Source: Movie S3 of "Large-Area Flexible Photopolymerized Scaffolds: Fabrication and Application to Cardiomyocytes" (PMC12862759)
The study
The authors use ultrashort laser pulses to write thin, flexible, free-standing acrylic (IP-Visio) scaffolds with fibre-like, round-hole or hexagonal designs, some coated with a thin laser-annealed gold layer, and test how heart muscle cells interact with them.

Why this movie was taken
It belongs to the first cell tests. Cardiomyocytes differentiated from a commercial (Gibco) human induced pluripotent stem cell line were seeded on Matrigel-coated scaffolds (350,000 cells per scaffold) and filmed after 7 days of culture. The view is a single panel of transmitted light microscopy, apparently with no fluorescent marker, so colours do not report any molecule. The frames show a regular array of rounded openings separated by scaffold walls. Which scaffold design and pore size this is, and whether it is gold-coated, is not stated. No clock or scale bar is printed, and the frame interval is not given; the file has 434 frames.

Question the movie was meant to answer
Do the cardiomyocytes show contractile activity after a week on the scaffold, and if so, where and in what pattern?

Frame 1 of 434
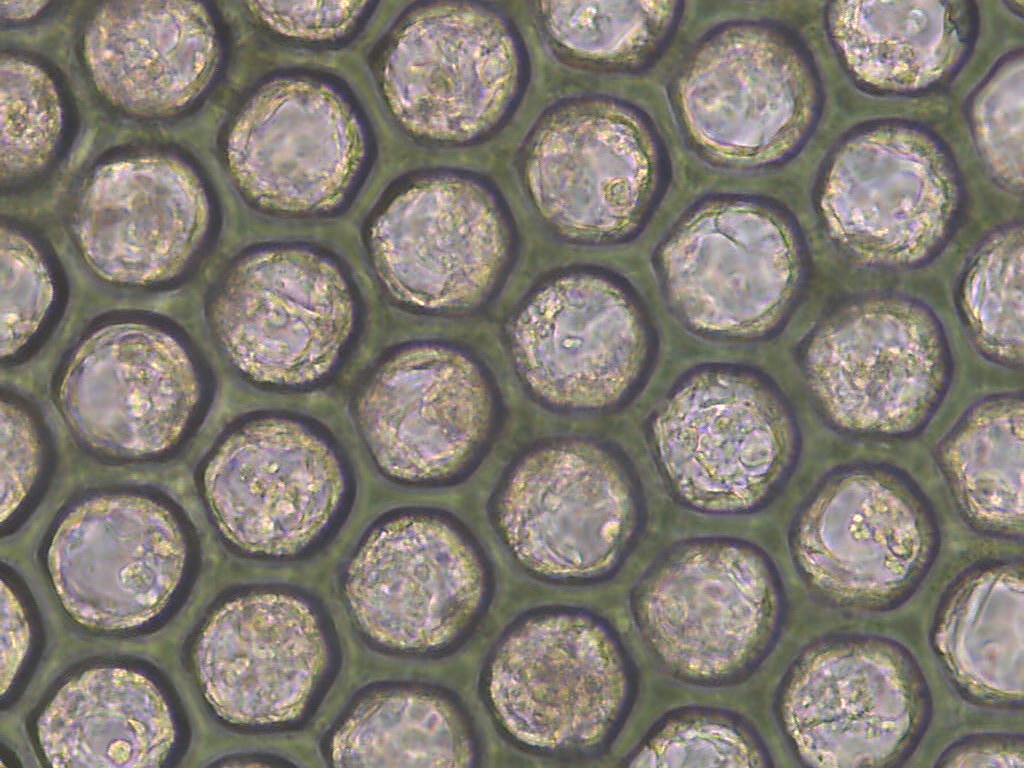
Human iPSC-derived cardiomyocytes have settled into this scaffold and, after a week, occupy nearly every opening as small, separate pockets of tissue. The polymer walls give them a Matrigel-coated surface to grip through integrins, and probably also a mechanical load to pull against. In cardiomyocytes generally, pacemaker-like depolarisation opens L-type calcium channels, the sarcoplasmic reticulum releases more calcium, and sarcomeres shorten; gap junctions pass the excitation on, so connected cells twitch together. iPSC-derived cells are usually immature and often beat spontaneously, without a stimulus. The movie asks whether these cells do so, and whether pockets separated by walls share a rhythm, which would require cell bridges over or under the walls or mechanical coupling through the flexible polymer.

The cells are unevenly packed. In many pores granular, refractile material hugs the wall around a clearer centre, suggesting that cells attached to the sidewalls and spread inward, while other pores are filled across. A few hold taut-looking strands, possibly elongated cells or matrix under tension, and some contain clusters of rounded bodies that may be poorly attached or dying cells. Without labels, cardiomyocytes cannot be told from other cells, and one still frame cannot show beating.

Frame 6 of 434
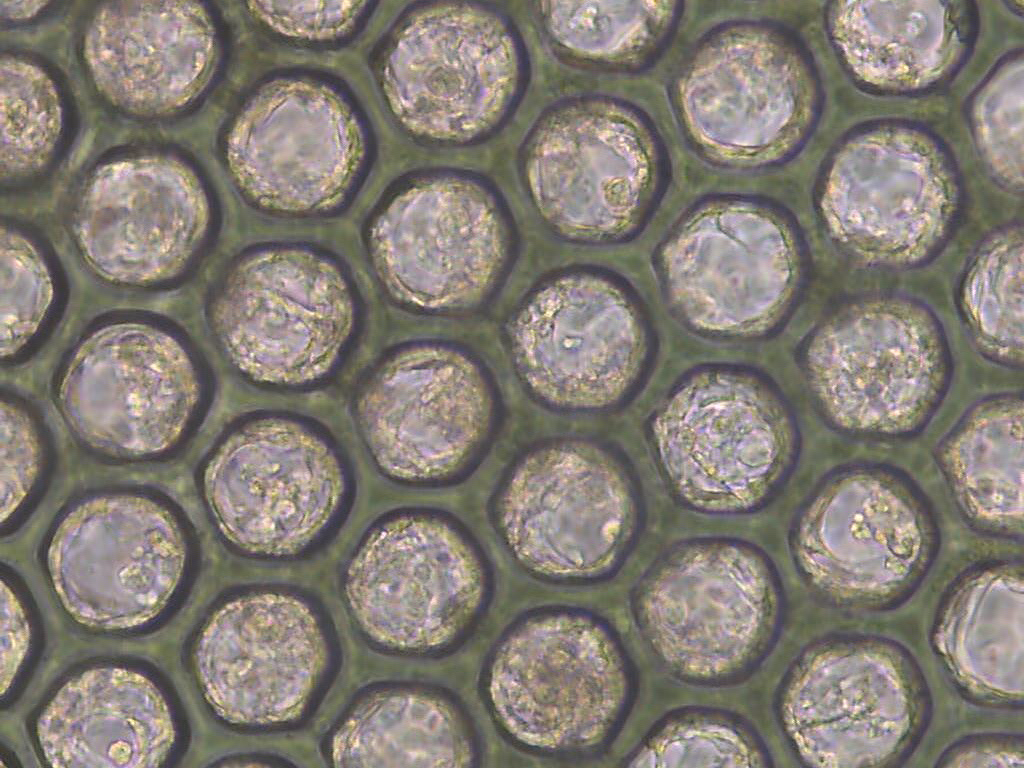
The cardiomyocytes are relaxing: the tissue was already contracted when the recording began, and it now spreads back toward the pore walls. In the densely packed pore, rounded outlines settle into curved strands, and in a pore near the upper edge a ring-like fold opens out of looser texture. The movement is graded over several frames and mostly outward, as expected when stretched attachments and elastic proteins such as titin draw the tissue back once cross-bridges let go. The scaffold walls hold still, so neither stage drift nor a whole-field focus shift explains it.

Every pore in view takes part, including those where the eye barely catches it. By this frame most have lost more than half of their displacement, while a few, such as the pore crossed by a strand, lag behind. Relaxation in step suggests that the pockets had contracted together, but part of one beat cannot show whether excitation passes through cells, the polymer pulls them mechanically, or they coincide by chance.

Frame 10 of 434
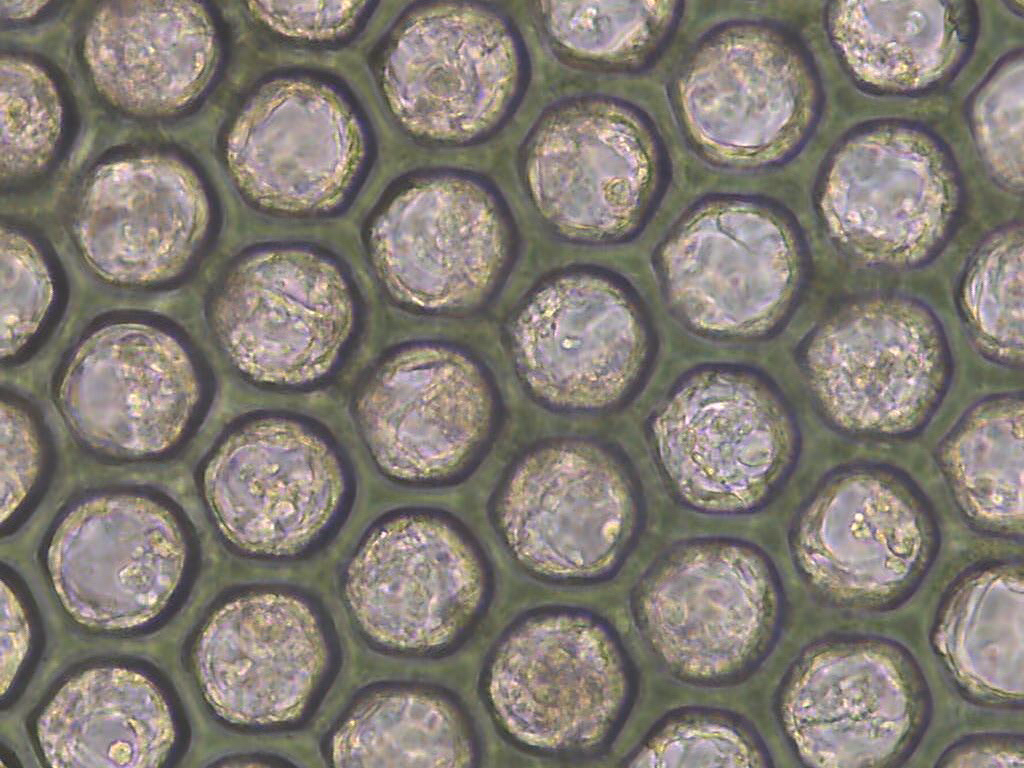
The tissue finishes relaxing and comes to rest. Most of the remaining recoil is over within the next two frames, and by now every pore holds its resting shape, with almost nothing changing afterward. The ring-like fold near the upper edge is open, the curved strands of the dense pore have settled, and the lower pore's strand near the sidewall lies less distinct, so these are the looks of relaxed tissue rather than of a held contraction.

In cardiomyocytes generally, this state follows when SERCA pumps calcium back into the sarcoplasmic reticulum and cross-bridges detach, and in spontaneously beating cells the membrane then drifts slowly toward its next threshold. Neither calcium nor voltage is visible here. All pockets becoming still together makes a shared rhythm more likely, though no new contraction has started yet.

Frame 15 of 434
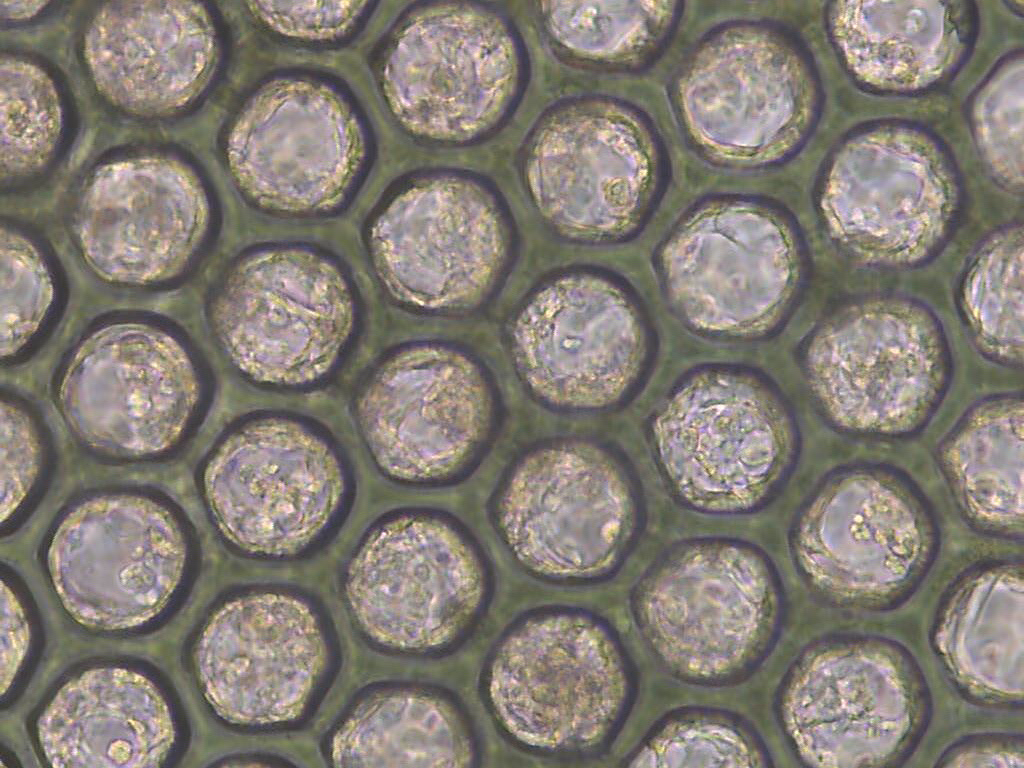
The cardiomyocytes contract. After a short rest the pockets shorten within about three frames, and nearly every one draws its contents inward from the walls. In the pore near the upper edge the ring-like fold collapses into looser, streaked texture, and in the densely packed pore the curved strands bunch into a cluster of rounded outlines, the same contracted look as at the start. The walls hold still, so the cells pull within the pores.

So fast an onset after stillness, against the slower earlier recoil, fits an action potential that opens L-type calcium channels, triggers release from the sarcoplasmic reticulum and lets sarcomeres shorten, though none of these is imaged. The pores begin within about one frame of each other, including those where motion is hard to see. That argues for a common trigger reaching the whole field rather than separate pacemakers, but does not show how it crosses the walls.

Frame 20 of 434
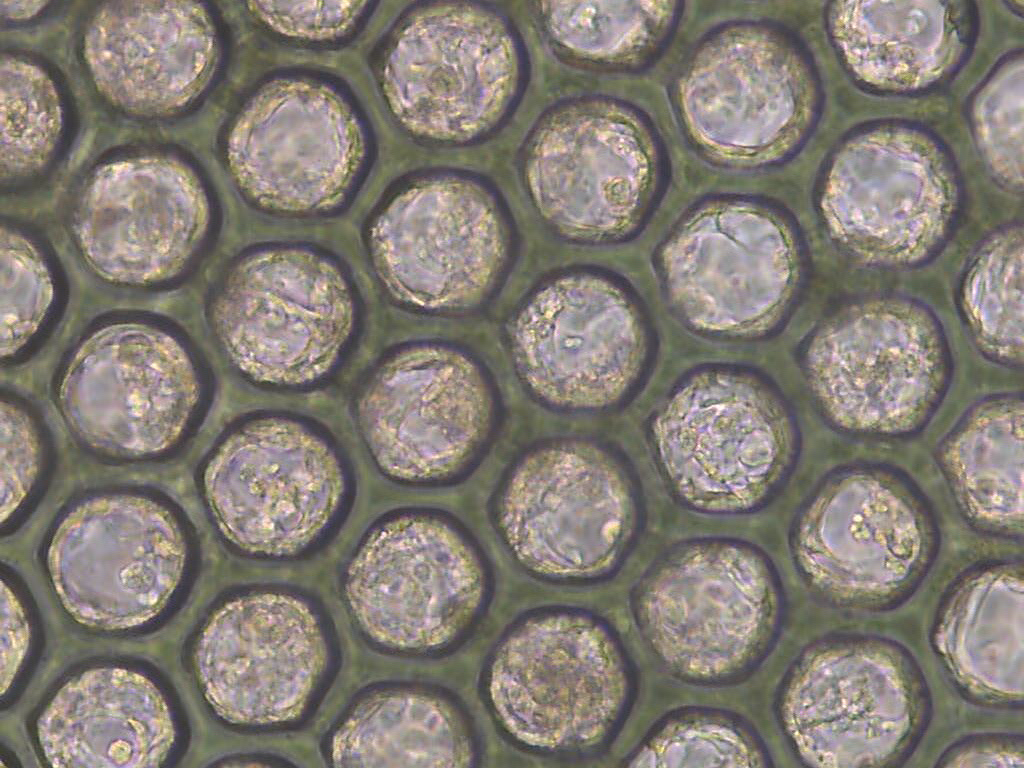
The pockets hold their contraction for several frames and are only now starting to let go. Displacement peaks about three frames after onset and has eased slightly on average. Some pores are clearly recoiling already, and the ring-like fold near the upper edge is beginning to reappear, while the pore crossed by a strand and the central pore are still near their peak. The walls remain fixed.

The contraction therefore starts almost together but ends at somewhat different times. A common electrical trigger with local differences in calcium clearance, cell number or the stiffness of the attachments could produce that, but none of these is measured. The contracted shape matches the one at the start of the recording, so the same attachments are probably loaded each time. No stimulus is described, so the beating is probably spontaneous. Small movement in some pores may mean fewer or weaker muscle cells, or motion out of the focal plane.

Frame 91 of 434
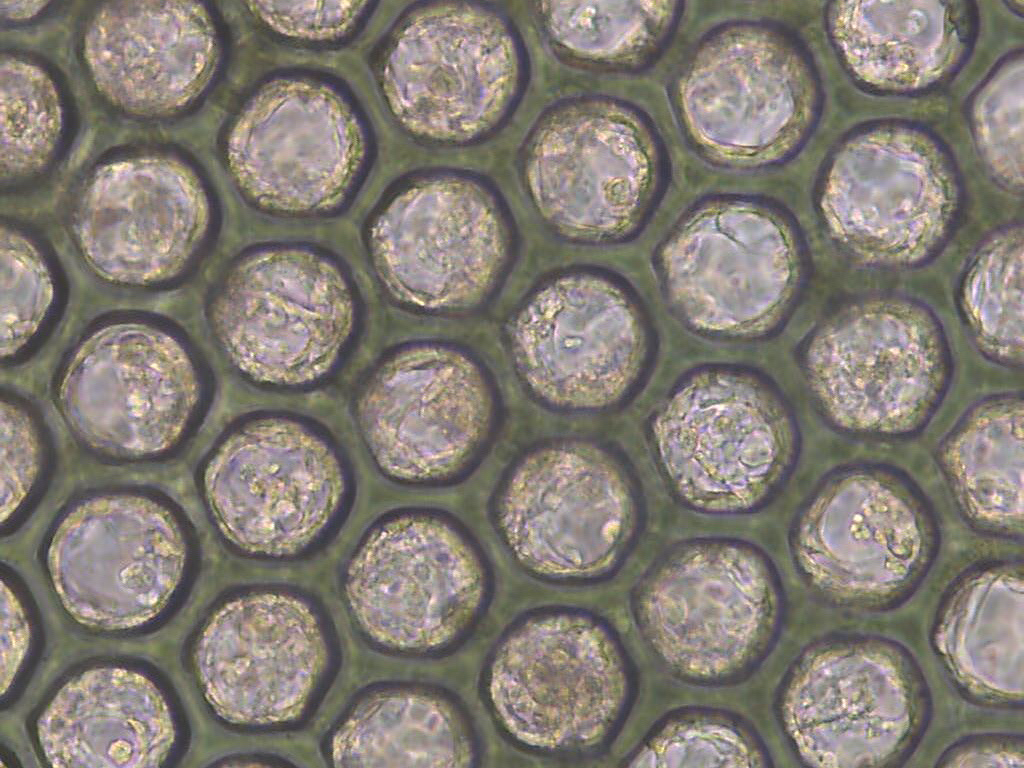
The cardiomyocytes go on beating together, contracting four more times since the previous note, and are now late in the fourth contraction, starting to relax. Beats come about 16 frames apart at first and then about 19. Each contraction lasts about the same time, so the slowing comes mainly from longer rests, as when a pacemaker depolarises more slowly between beats.

The architecture is kept, as expected if the same attachments are loaded and unloaded rather than rebuilt or torn away: the strand across one pore stays anchored at both sides and the rounded bodies stay in their pores. In the central pore, the refractile body pales and shifts slightly with each contraction and returns at rest, so it is carried by the beating tissue and does not migrate.

The walls show no visible bending, so contraction strains the polymer too little to see here. Motion differs in size between pores, but all of them follow the same beats, even as the interval changes.

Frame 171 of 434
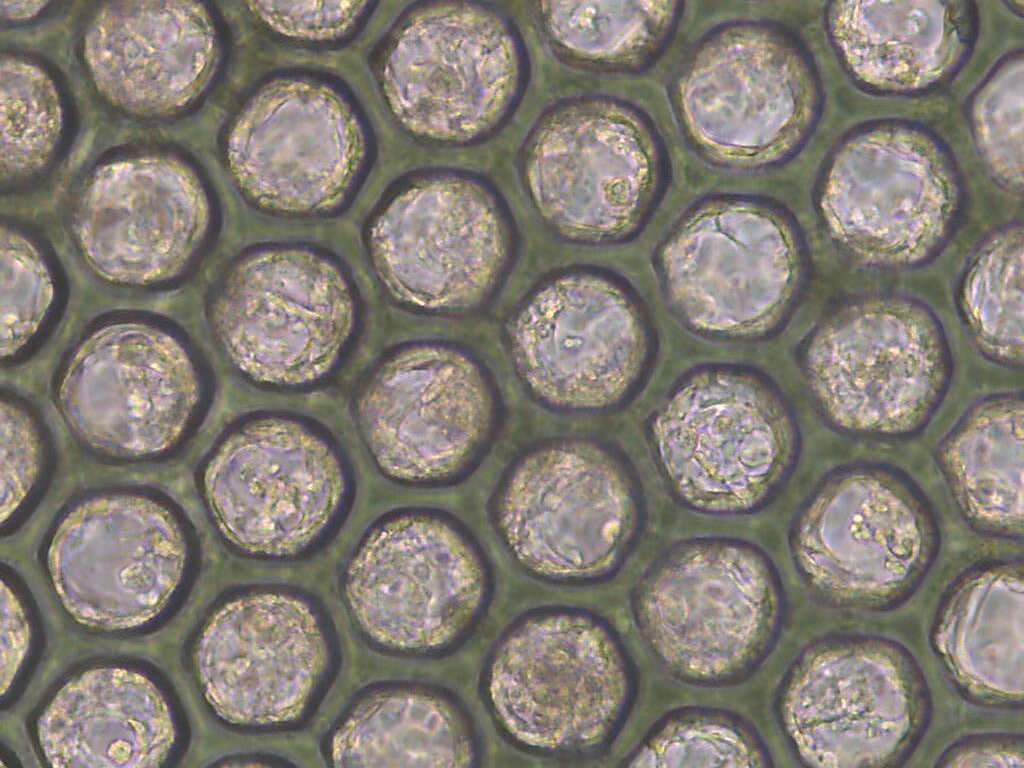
The cardiomyocytes have contracted four more times and are caught again in the contracted state, about six frames after onset. The rhythm is uneven: one rest, the longest so far, stretches the interval to more than 23 frames, and the next beat follows after only about 17. Every pocket shares both the pause and the early beat, which independent pacemakers would be very unlikely to do. The pockets are therefore coupled or driven by a common source, though the route across the walls is not visible.

The tissue keeps its architecture: the strand across one pore is held at both ends, and the rounded bodies elsewhere have neither dispersed nor visibly accumulated. The small differences in texture near the upper edge and in the densely packed pore reflect the phase of the beat. Adhesions to the Matrigel-coated walls evidently withstand the cyclic load, probably through integrins linked to the contractile cytoskeleton. Sustained beating also needs ATP for cross-bridge cycling and calcium reuptake, though neither is measured.

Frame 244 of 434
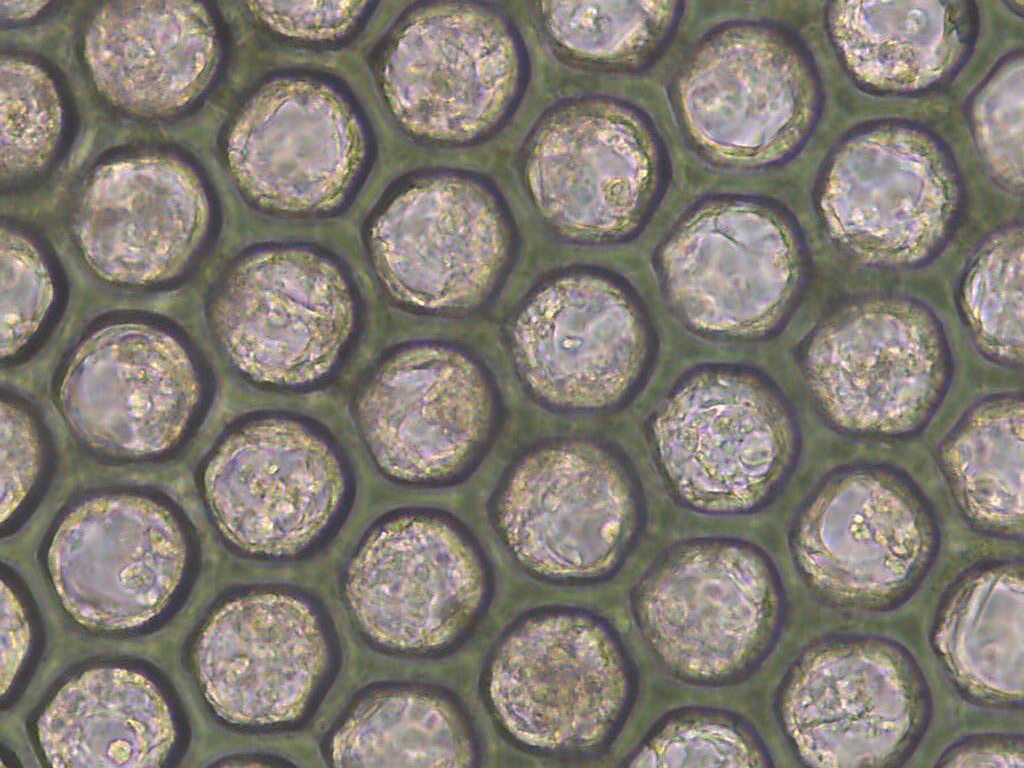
The tissue is at the height of a contraction, the fourth since the previous note, about two frames after onset. The dense pore's contents are bunched, the ring-like fold near the upper edge is lost, and the wedge-shaped strand in the pore near the centre is displaced with the tissue around it. All pockets show the same phase, and intervals between about 16 and 21 frames continue to vary together across the field.

The central pore keeps its refractile body and granular sidewall clump, and the upper pore beside it keeps its rounded body against the wall, so neither attachment loss nor migration is evident. Contractions reach about the same size as in the early beats, and the tissue returns between them to nearly the same resting shape. Recovery without progressive tightening argues against a developing contracture, which in cardiomyocytes can follow failed calcium removal or ATP depletion, so calcium handling and energy supply are probably adequate, though neither is measured. The walls do not visibly bend.

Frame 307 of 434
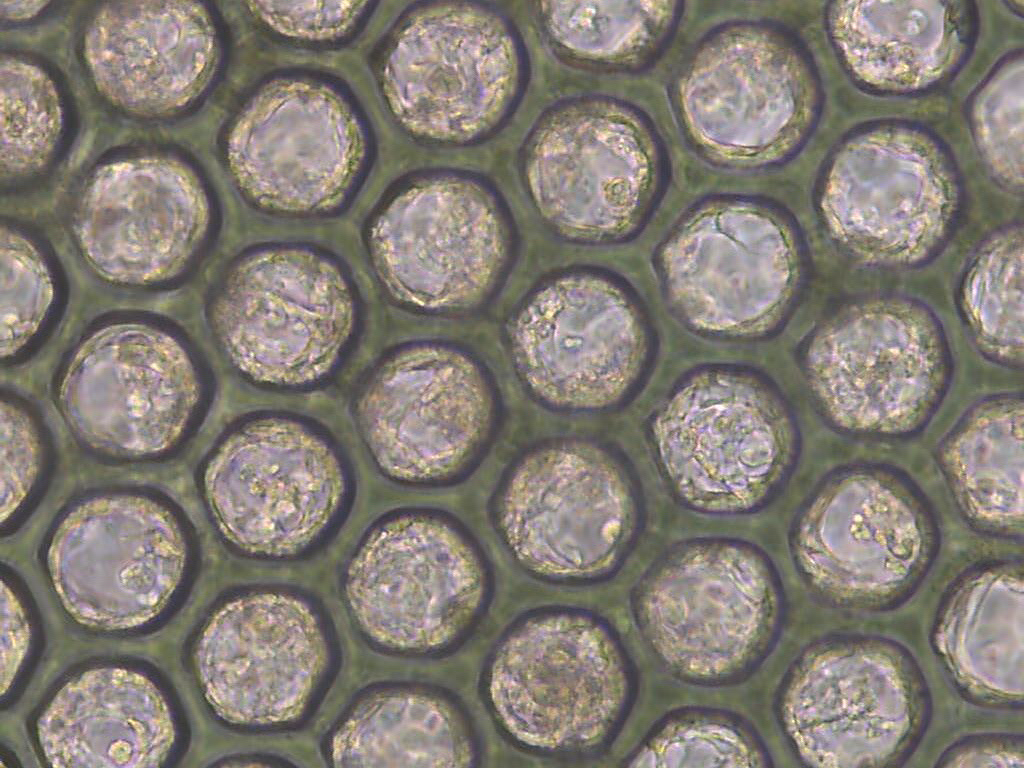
The cardiomyocytes have contracted three more times and are now starting to relax from the third. Intervals swing from about 17 frames to nearly 23 and back to about 18, with one long rest before the second beat. The contractions themselves hardly change in length, at about ten frames, so the variation lies in the resting time between beats, which points to an unsteady pacemaker rather than unsteady contraction. A rate in beats per minute cannot be given.

The pockets keep step through the long rest and the shorter ones, which supports a shared rhythm far more strongly than matching shapes in single frames could. The ring-like fold near the upper edge reopens as its tissue begins to recoil. The central pore's refractile body is paler and slightly displaced during contraction and brighter at rest, probably because the tissue tilts or moves through focus. The rounded body above it stays against its wall and the strand across another pore remains in place, so attachment loss is not evident.

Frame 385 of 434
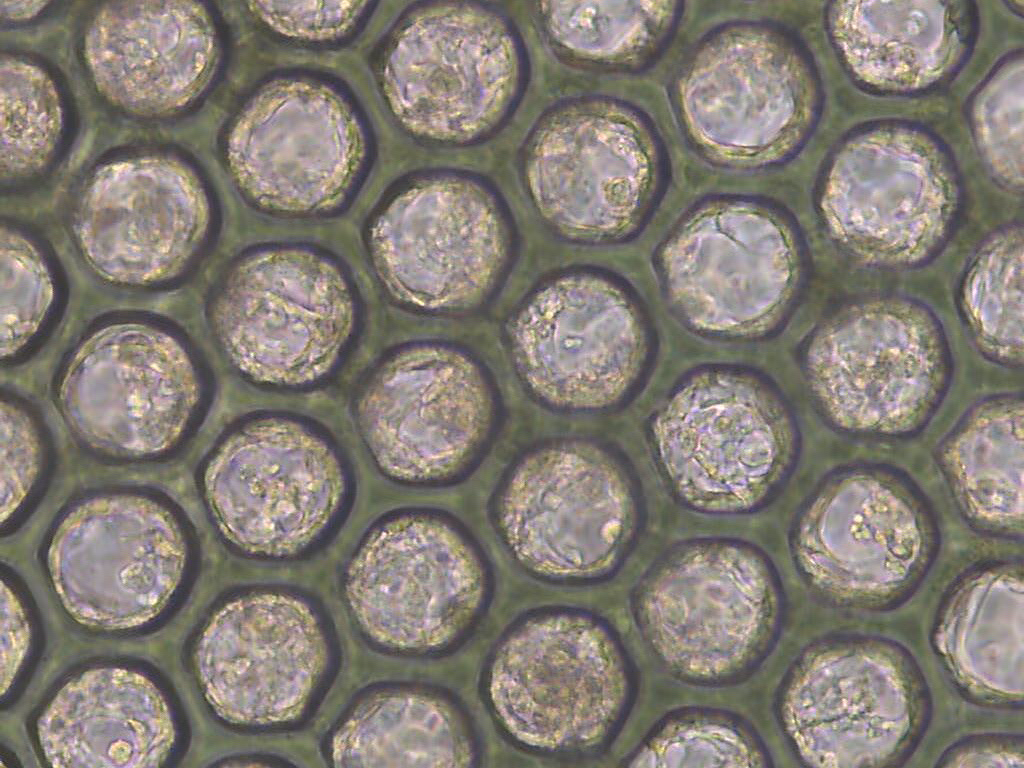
The cardiomyocytes beat four more times, now more steadily at about 19 to 20 frames, and are beginning to relax from the fourth contraction, which started about seven frames ago. In the central pore, the refractile body is brightest while the tissue rests, then pales and shifts slightly as the neighbouring granular clump is drawn along, and it has not yet recovered. The pale, displaced state is therefore the shortening phase, probably because contraction tilts or lifts the tissue, and calcium reuptake and elastic recoil presumably restore it.

The rounded body in the pore above stays against its wall, and the strand crossing another pore is still held at both sides, so the attachments carry the repeated load.

The pockets remain in step, but some are further into relaxation than others: the ring-like fold near the upper edge is already partly open while the dense pore is still contracted. The beat begins together and ends at slightly different local times, so unequal shapes in one frame do not count against a shared rhythm.

